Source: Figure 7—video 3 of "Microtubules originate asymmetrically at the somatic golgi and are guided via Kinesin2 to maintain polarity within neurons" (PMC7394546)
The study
The authors use sensory dendritic arborisation neurons of third-instar Drosophila larvae to ask where microtubules start and how their growth is organised in the cell body (soma), axon and dendrites. In these neurons, axon microtubules mostly have their plus ends pointing away from the soma, while most dendrite microtubules have them pointing towards it.

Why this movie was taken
It is one of the knockdown experiments on Kinesin-2, a motor that moves towards microtubule plus ends. A class I neuron expresses RNAi against Klp64D, a Kinesin-2 component, and EB1-GFP (greyscale), both driven by 221-Gal4. EB1-GFP binds growing microtubule ends and appears as moving bright 'comets', typically marking plus ends. Single panel, one focal plane, widefield epifluorescence, dissected larva, one image every 5 s; the printed clock (min:s) runs from 00:00 to 06:35. Printed labels mark one axon and three dendrites. Scale bar 5 µm. No control neuron is shown.

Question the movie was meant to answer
When Klp64D is knocked down, how do growing microtubule ends behave in the soma and where it meets the axon and dendrites?

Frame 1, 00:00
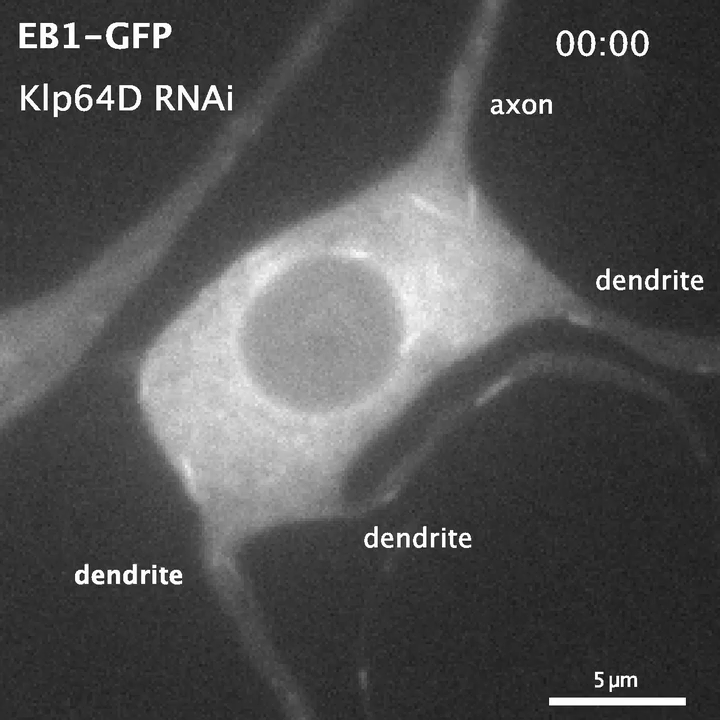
This class I sensory neuron has to maintain two opposite microtubule arrays from one soma: the axon array mostly points its plus ends outward, while the dendrite arrays mostly point theirs back toward the cell body. Microtubules growing within the soma therefore face a choice of exits. Entering the axon would match its polarity, whereas entering a dendrite would add plus ends running against the resident array. Earlier work in fly dendrites suggests that Kinesin-2, linked to growing tips through APC and EB1, can steer a tip along an existing microtubule toward that track's plus end. Such tracks would lead somatic tips into the axon and away from dendrites, so Klp64D knockdown tests whether that guidance is lost.

At the start, the soma is rich in soluble EB1-GFP, which is dimmer in the round nucleus, and short bright streaks suggest that microtubules are already growing. Two lie near the axon base, others hug the nuclear envelope and the cortex beside one dendrite, and several lie within or at the mouths of dendrites. Polymerisation thus appears to persist under knockdown. A single frame cannot reveal direction or origin, and tips outside this focal plane are missed. With no control neuron, nothing here can yet be called abnormal.

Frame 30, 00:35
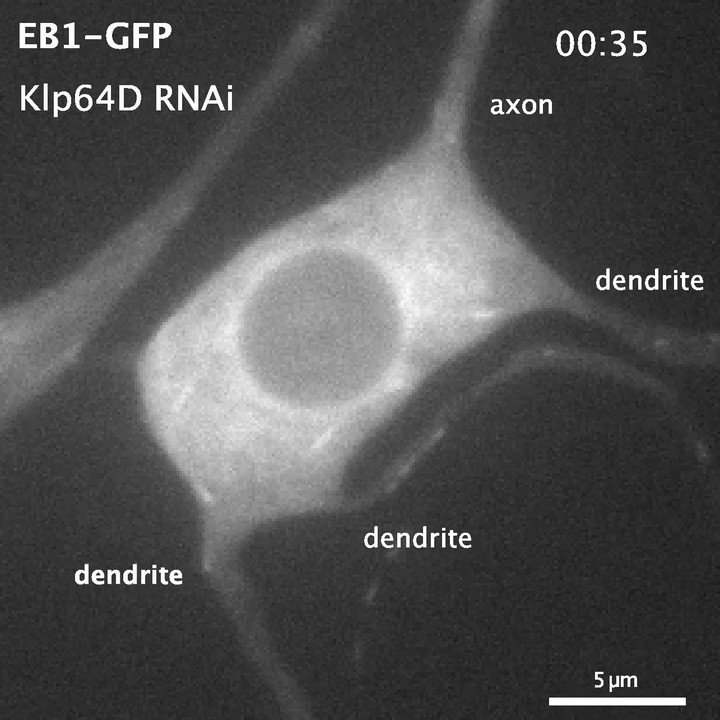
Growing ends now have readable direction, and the dendrites already carry plus ends running both ways. Some follow the expected polarity: in the upper dendrite a tip grows from the neck into the soma, covering about 4 µm in 25 s toward the nucleus, and at the lower-left dendrite one passes inward through the neck from 00:05 to 00:20. Yet another tip grows outward along that same lower-left shaft, about 2 µm by 00:30, and one more starts outward from its neck at 00:25. The process that appears to be the middle dendrite also carries inward and outward tips. Mixed polarity is what past failures of exclusion could leave behind, although I did not see these outward tips start in the soma.

The axon still receives somatic growth. One tip appears between nucleus and axon by 00:10, reaches the axon base by 00:25 at nearly 0.2 µm/s, and continues into the proximal shaft by 00:35. Residual Kinesin-2, other guidance or simply the tip's initial heading could explain this.

Other tips skirt the nuclear envelope; one leaves it toward the cortex on the lower-left dendrite's side and is the one to follow. I see no clear somatic tip entering a dendrite yet.

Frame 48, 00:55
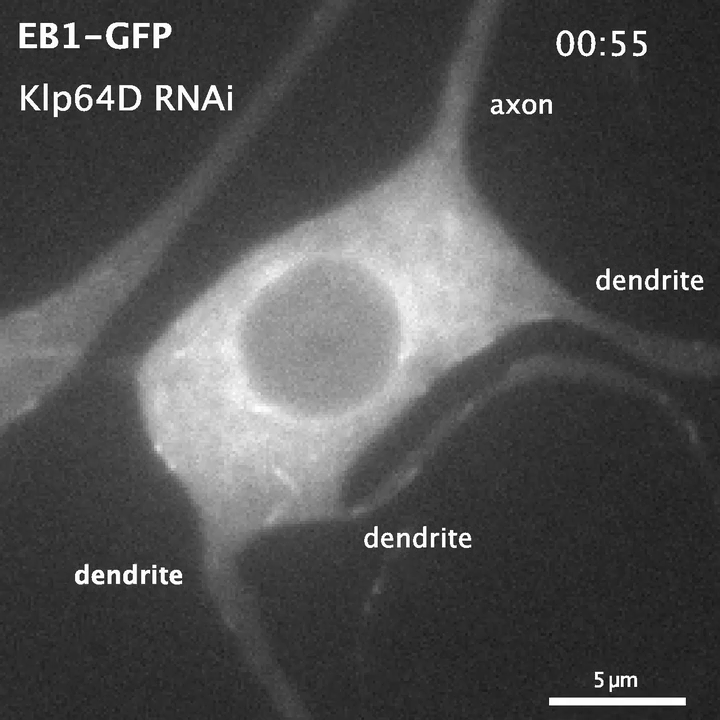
A growing end now runs from the axon base back into the soma, against the axon's usual polarity. It appears at the base at 00:35 and grows about 2.5 µm inward by 00:55, at 0.15–0.2 µm/s. It could belong to a misoriented axonal microtubule or one newly started at the base; its minus end is unseen.

The upper dendrite delivers a second tip, separate from the first arrival. It covers about 3 µm in 20 s to the nuclear envelope, and by 00:50–00:55 its signal lies along the envelope's edge, as if the microtubule were bending around the nucleus. At that dendrite's mouth another tip heads the other way, about 1 µm outward between 00:45 and 00:55.

The perinuclear tip I was following advances at roughly 0.15 µm/s, and by 00:55 reaches the cortex between the two lower dendrites, beside the lower-left dendrite's mouth. Its path resembles an approach to a dendrite, the behaviour Kinesin-2 guidance is proposed to prevent, but it has not entered. Within that dendrite's shaft, the tip that left the neck grows about 2 µm farther outward, so opposing growth there is sustained rather than a flicker.

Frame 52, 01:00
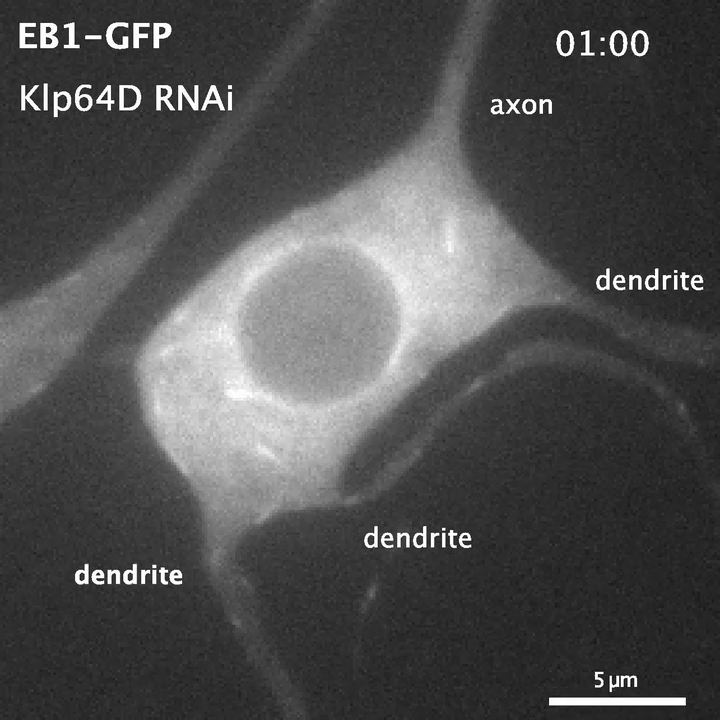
The somatic tip approaching the lower-left dendrite is still growing and appears to be turning along the cortex into that dendrite's mouth. Relative to the nucleus, since the whole cell shifts slightly, it advances another 0.7–0.8 µm in 5 s, about 0.15 µm/s, although its signal is now faint. It has neither stopped nor clearly passed the neck, so entry remains unproven.

Its neighbour grows the other way, about 1 µm obliquely past the nucleus toward the cortex farthest from the axon, so oppositely directed plus ends share this small region.

The nucleus also appears to deflect growth. A tip on its lower-left side advances tangentially off the envelope, away from the axon side, while the EB1 signal from the upper-dendrite arrival shifts slightly further around the opposite edge. Below the axon base, the tip that came from the base gains about another 1 µm deeper into the soma. It is therefore not axon-bound but growing away from the axon, showing that proximity to that exit does not set a tip's heading.

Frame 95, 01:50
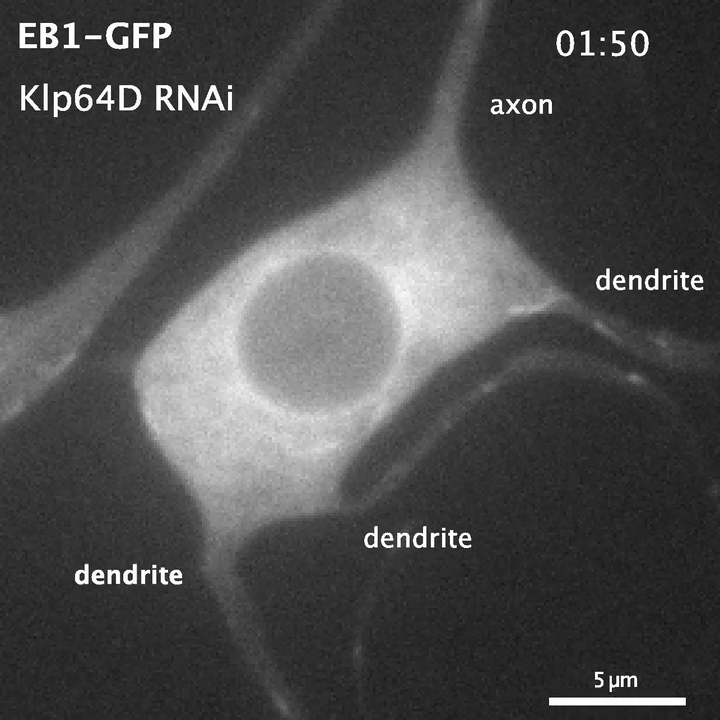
Growing plus ends do not converge on the axon during this interval. The tip from the axon base keeps growing away from it, passing between nucleus and upper dendrite before disappearing by about 01:15. Another grows about 1.5 µm in 10 s from the soma toward the cortex beside the upper dendrite's mouth (01:10–01:20).

The nucleus-skirting tip and its neighbour both continue to the soma's side away from the axon, the neighbour covering about 4 µm in 30 s. The cortex probably stops or deflects them, since neither is evident by 01:40.

Three tips approach the lower-left dendrite: the faint one I was following, one from the far cortex that reaches the neck by 01:20, and one running along the cortex from the middle dendrite's side that reaches it by 01:30. None is followed down the shaft. Farther out, however, the earlier outward tip grows another 3–3.5 µm away from the soma by 01:50, about 0.07 µm/s, and the middle dendrite also carries outward growth.

The upper dendrite still delivers normally oriented ends: two tips grow somaward along its shaft, the first reaching the soma by 01:50. Guidance therefore looks weakened while part of the inward array remains.

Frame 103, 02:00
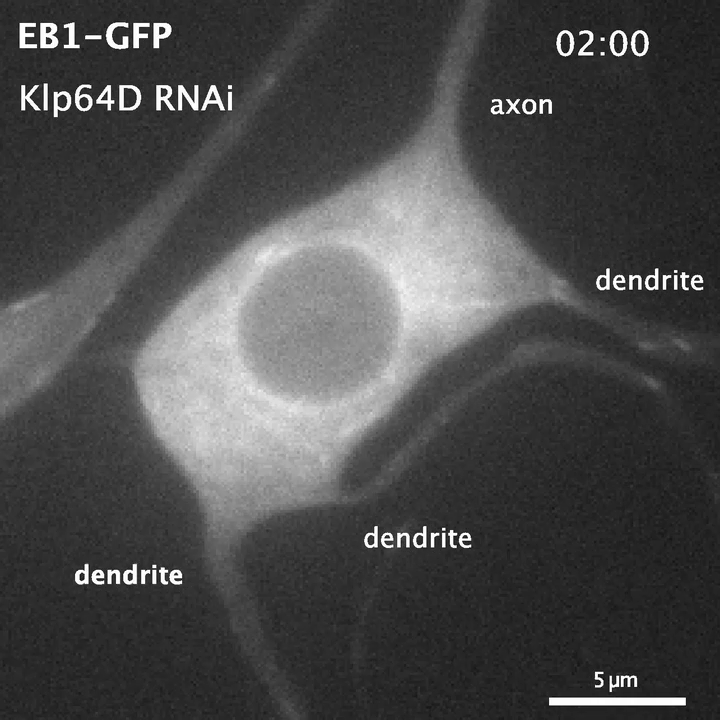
The upper dendrite is still feeding growing plus ends into the soma. The EB1 streak in its mouth advances toward the nucleus by nearly 2 µm in 10 s, leaving the cortex for the cytoplasm. A second tip, first seen in the shaft, follows to the dendrite's neck at a similar rate. Both fit the resident plus-end-somaward array, so Klp64D knockdown has not abolished that polarity here. Inward tips may also help by opposing growth out of the soma, but these frames do not test that.

The other dendrites show that this array is not uniform. In the looping process that appears to be the middle dendrite, an EB1 spot shifts about 1 µm away from the soma, extending outward growth already under way there. In the lower-left shaft, the long-lived outward tip is leaving the field. Such plus ends run against the usual dendritic polarity, whatever their origin.

A bright streak also appears on the nuclear envelope, on the side away from the dendrites, with no readable direction. I see no somatic tip entering the axon or a dendrite in these 10 s.

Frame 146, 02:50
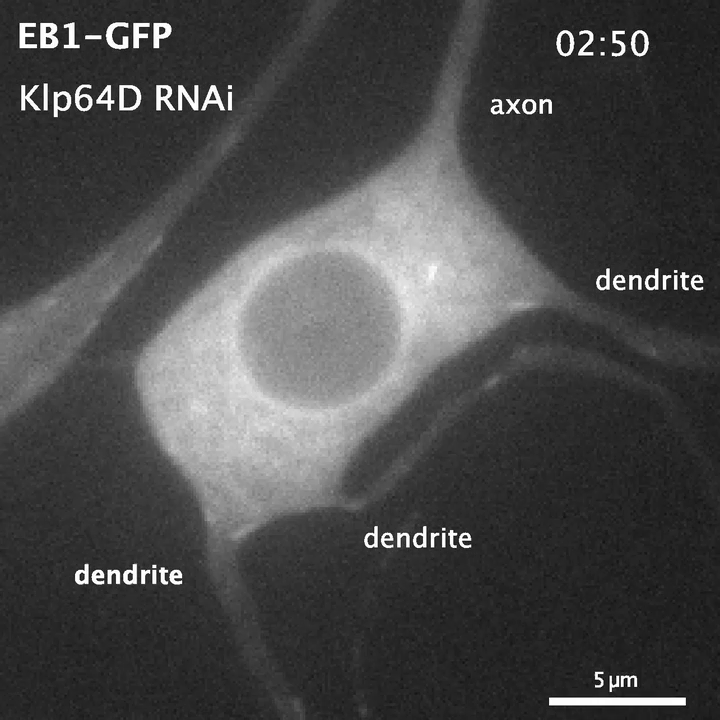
Microtubules from the upper dendrite continue to feed plus ends into the soma, but their paths now diverge. The second arrival grows obliquely across the axon-side cytoplasm rather than toward the nucleus, covering about 5 µm between 02:05 and 02:30 (roughly 0.2 µm/s). It then passes below the axon base and by 02:35 is nearing the opposite cortex, so it bypasses the axon instead of turning in. The first arrival abuts the nuclear envelope by 02:15.

Growth also runs outward in dendrites. In the upper dendrite's shaft one tip grows about 2.5 µm away from the soma between 02:20 and 02:50, and in the lower-left shaft another covers more than 1 µm from 02:10 to 02:25. Both begin within the shaft, so they show mixed polarity rather than new entry.

On the soma's far side, one tip grows away from the nucleus toward the cortex, while another follows the cortex to the lower-left dendrite's mouth. By 02:50 a bright tip that travelled along the lower cortex lies at that dendrite's neck. Repeated approaches fit weakened guidance, but no shaft entry is visible yet.

In the middle dendrite, one tip moves about 1 µm somaward between 02:05 and 02:15, so normally oriented growth persists there too.

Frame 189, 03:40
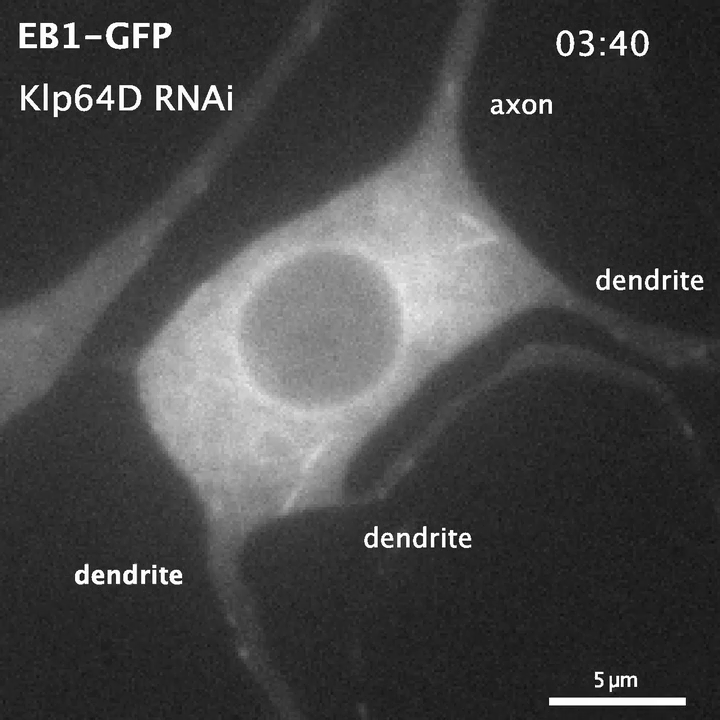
The lower-left dendrite now admits growing plus ends that run on down its shaft. Two tips reach the neck from the soma, one along each wall, and cross there by 03:00. Outward growth then continues in the shaft: one track advances nearly 3 µm from 03:00 to 03:40 (about 0.07 µm/s), with a second outward tip ahead of it. At least one somatic tip has therefore probably entered, adding plus ends that oppose the resident array, as weakened Kinesin-2 guidance would predict. Two inward tips approach along the same shaft, so resident growth has not been lost.

The upper dendrite behaves similarly. A tip first seen at its mouth at 03:05 grows over 2 µm outward by 03:40, passing an incoming one.

The axon is not closed: from 03:15 a tip grows outward through its base and about 2 µm along the proximal shaft by 03:40, though its start in the soma is too faint to be sure.

Between nucleus and middle dendrite, two aligned tips grow toward the lower cortex from 03:25, the leader at about 0.15 µm/s, perhaps along one track. Two more diverge between axon and upper dendrite, one heading to the cortex.

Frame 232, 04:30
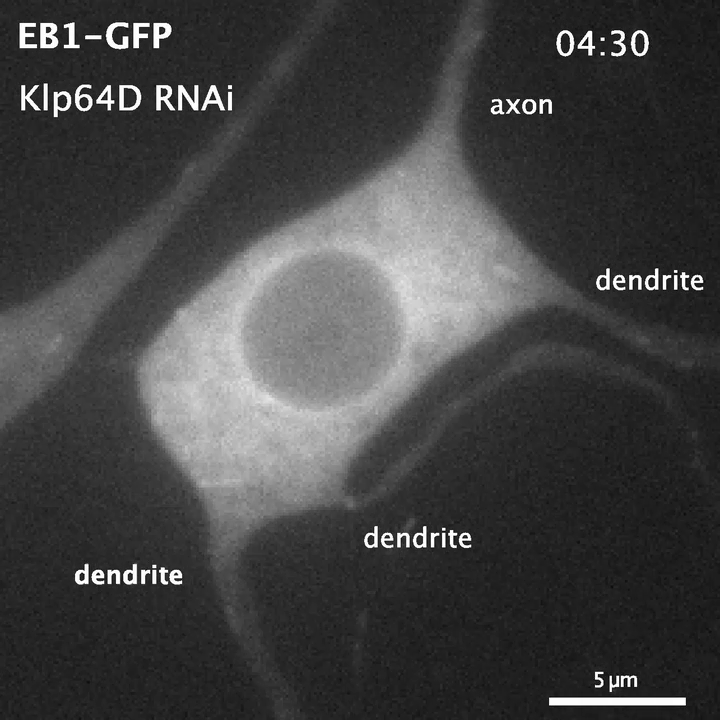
The soma now sends a growing plus end into the upper dendrite, the clearest failed exclusion so far. The tip that met the cortex between axon and upper dendrite follows it to the dendrite's mouth by 04:05–04:10, passes an incoming tip, and grows about 2 µm along the shaft by 04:30 (0.1–0.15 µm/s). It adds an end that opposes the resident array, as lost Kinesin-2 guidance would predict. Its former neighbour instead passes below the axon base without entering.

A second somatic tip reaches the lower-left dendrite. From the lower cortex near its mouth at 04:05 it advances about 2 µm into the neck by 04:20 (0.15 µm/s), then is lost by 04:30, so travel down the shaft is not seen. Another nearby grows to the cortex above the neck.

Dendrites still deliver plus ends: one grows about 3 µm along the middle dendrite between 03:55 and 04:20, reaching its junction with the soma, and another leaves the upper dendrite's mouth by 04:30. The upper dendrite's earlier outward tip continues to about 04:05. Each dendrite thus holds both orientations, with entry from the soma one visible source.

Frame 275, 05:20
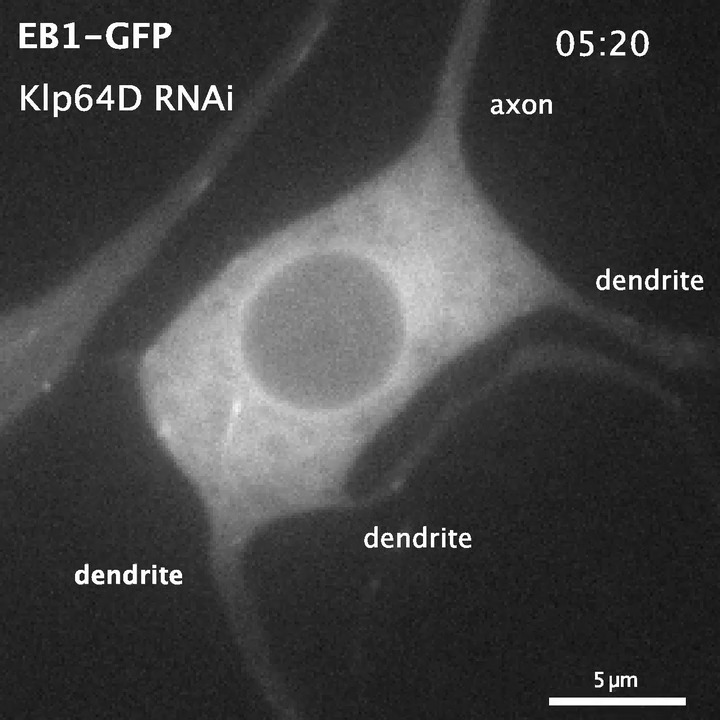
The lower-left dendrite now delivers a plus end to the soma, although the same shaft also grows outward. The inward tip is already in the shaft at 04:30, reaches the neck by 04:55 and leaves the mouth at 05:00; a bright comet then grows about 3.5 µm toward the nucleus by 05:20 (0.15–0.2 µm/s). From about the same place in the shaft, a second tip sets off away from the soma at 04:30 and is still growing outward at 05:20. Their common starting region suggests local initiation in the dendrite, so not every opposing plus end need have entered from the soma.

The middle dendrite shows both directions too. One tip passes inward through its junction with the soma by 04:45, running on along the lower cortex, while another starts near that junction at about 04:35–04:50 and grows outward, roughly 1.5 µm by 05:20.

Within the soma, one tip leaves the nuclear envelope at 04:35 but is soon lost. A later signal advances about 1 µm between 04:55 and 05:00 toward the far cortex.

In the proximal axon a tip grows about 1 µm outward from 04:35, but I see no somatic tip enter. A tip also grows outward in the neighbouring neuron's process, probably an axon.

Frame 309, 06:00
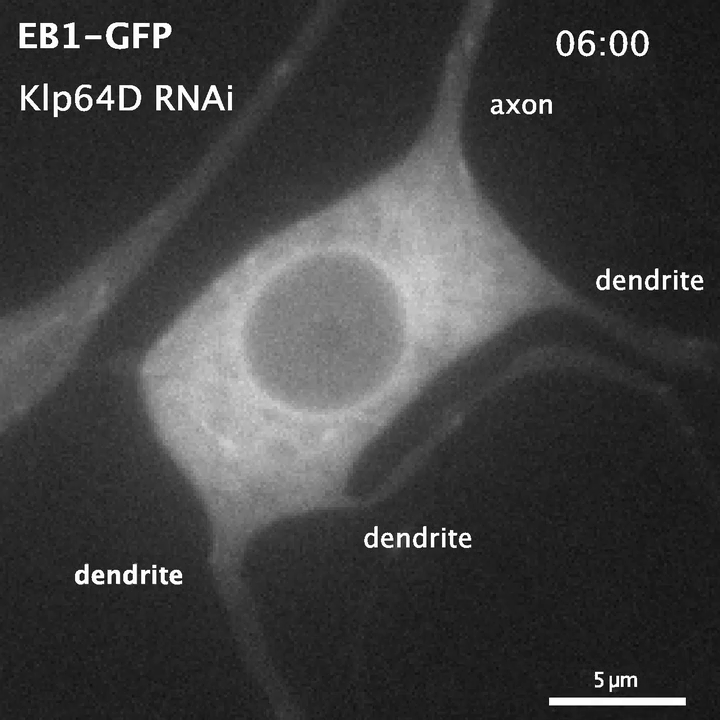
The soma now sends a growing plus end to the axon base. A streak along the cortex between axon and upper dendrite at 05:50 lies about 1.4 µm nearer the axon, at its base, by 06:00, with an intermediate position at 05:55. Knockdown has therefore not abolished this route, although shaft entry is not yet seen. Farther along the axon, another tip grows outward between 05:35 and 06:00, the orientation expected there.

The middle dendrite carries the opposite of its expected polarity: the tip that left its soma junction keeps growing outward, a further 3–3.5 µm by 06:00 at about 0.08 µm/s. In the lower-left shaft, the outward tip also continues until about 05:40.

The arrival from the lower-left dendrite reaches the nuclear envelope by 05:25 and bends along its side by 05:30, then is lost. Dendritic plus ends can thus grow deep into the soma, with the nucleus probably deflecting them.

Other somatic tips head elsewhere. One grows nearly 2 µm from the far cytoplasm toward the lower dendrites between 05:45 and 06:00, and a perinuclear signal leaves the envelope in their direction. Neither has reached a dendrite.

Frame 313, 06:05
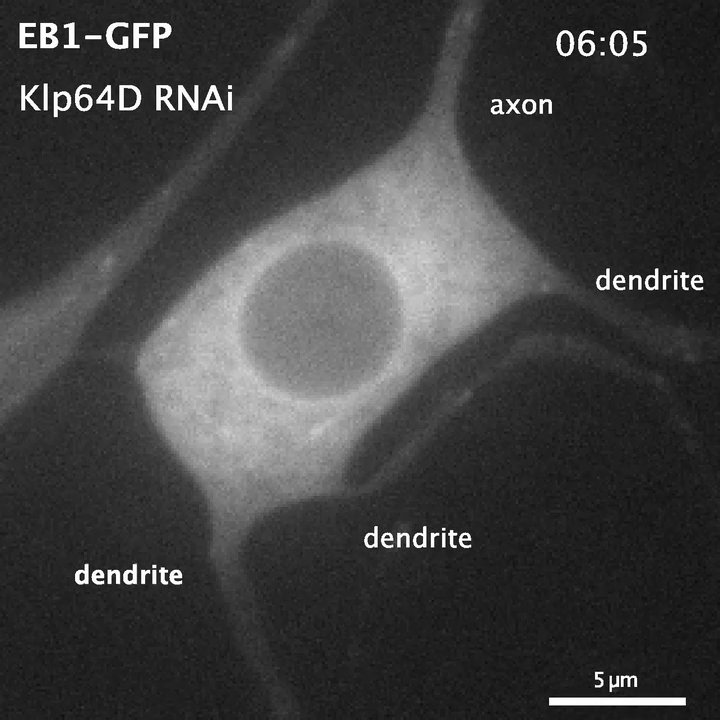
The soma's perinuclear plus end continues toward the lower dendrites instead of the axon. After allowing for the small shift of the whole cell, it grows about 0.5 µm in 5 s (0.1 µm/s), with its brighter end leading toward the lower-left dendrite and its EB1 tail trailing back alongside the nucleus. This supports the earlier reading that it left the envelope, but it is still well short of the neck. The tip ahead of it in the far cytoplasm barely advances relative to the nucleus and looks fainter, so its growth may be slowing or ending.

In the process that appears to be the middle dendrite, the outward tip gains about another 0.5 µm. Because the same spot has advanced steadily from near the soma since about 04:50, this is one plus end growing against the dendrite's usual polarity, not two tips confused.

EB1 also appears at the upper dendrite's mouth, direction unknown. The tip at the axon base is fainter and lies slightly closer to the shaft, so it may still be growing axonward, but entry remains unproven.

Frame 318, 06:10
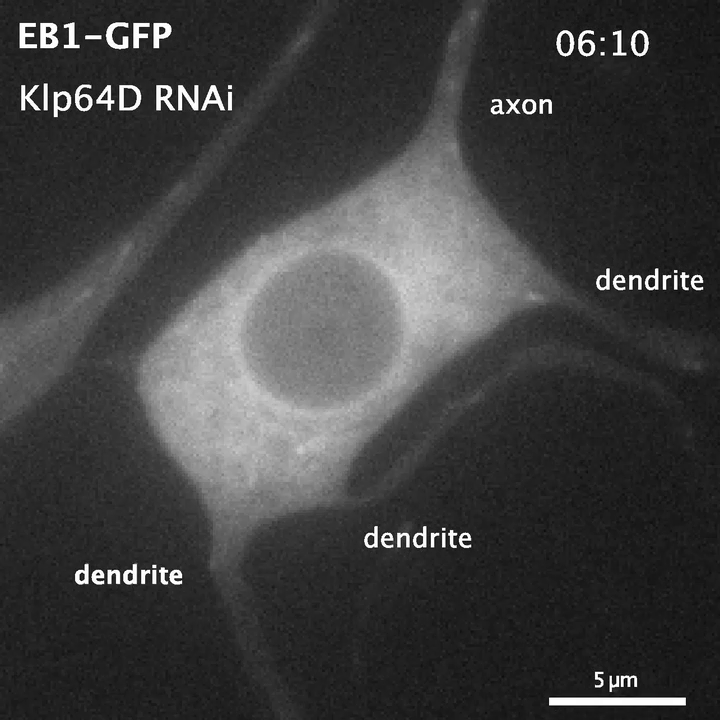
The perinuclear microtubule is still growing toward the lower-left dendrite, so this plus end has now held an axon-opposed heading through successive frames. Once the shift of the whole cell is subtracted, its brighter leading end advances roughly 0.6 µm in 5 s (about 0.12 µm/s). It remains well short of the neck, so this is an approach rather than an entry. The tip ahead of it in the far cytoplasm is no longer distinct, which fits growth ending there or the tip leaving focus.

The EB1 signal at the upper dendrite's mouth brightens and moves about 0.5 µm somaward, another arrival with normal plus-end-in orientation. In the middle dendrite, the outward tip shifts about 0.4 µm farther from the soma, continuing the growth against resident polarity followed since it left the soma junction.

The tip from the cortex beside the axon is distinct again and now lies at the entrance to the axon. Both exits are thus being approached at once, the axon by this tip and a dendrite by the perinuclear one, so headings remain mixed under knockdown.

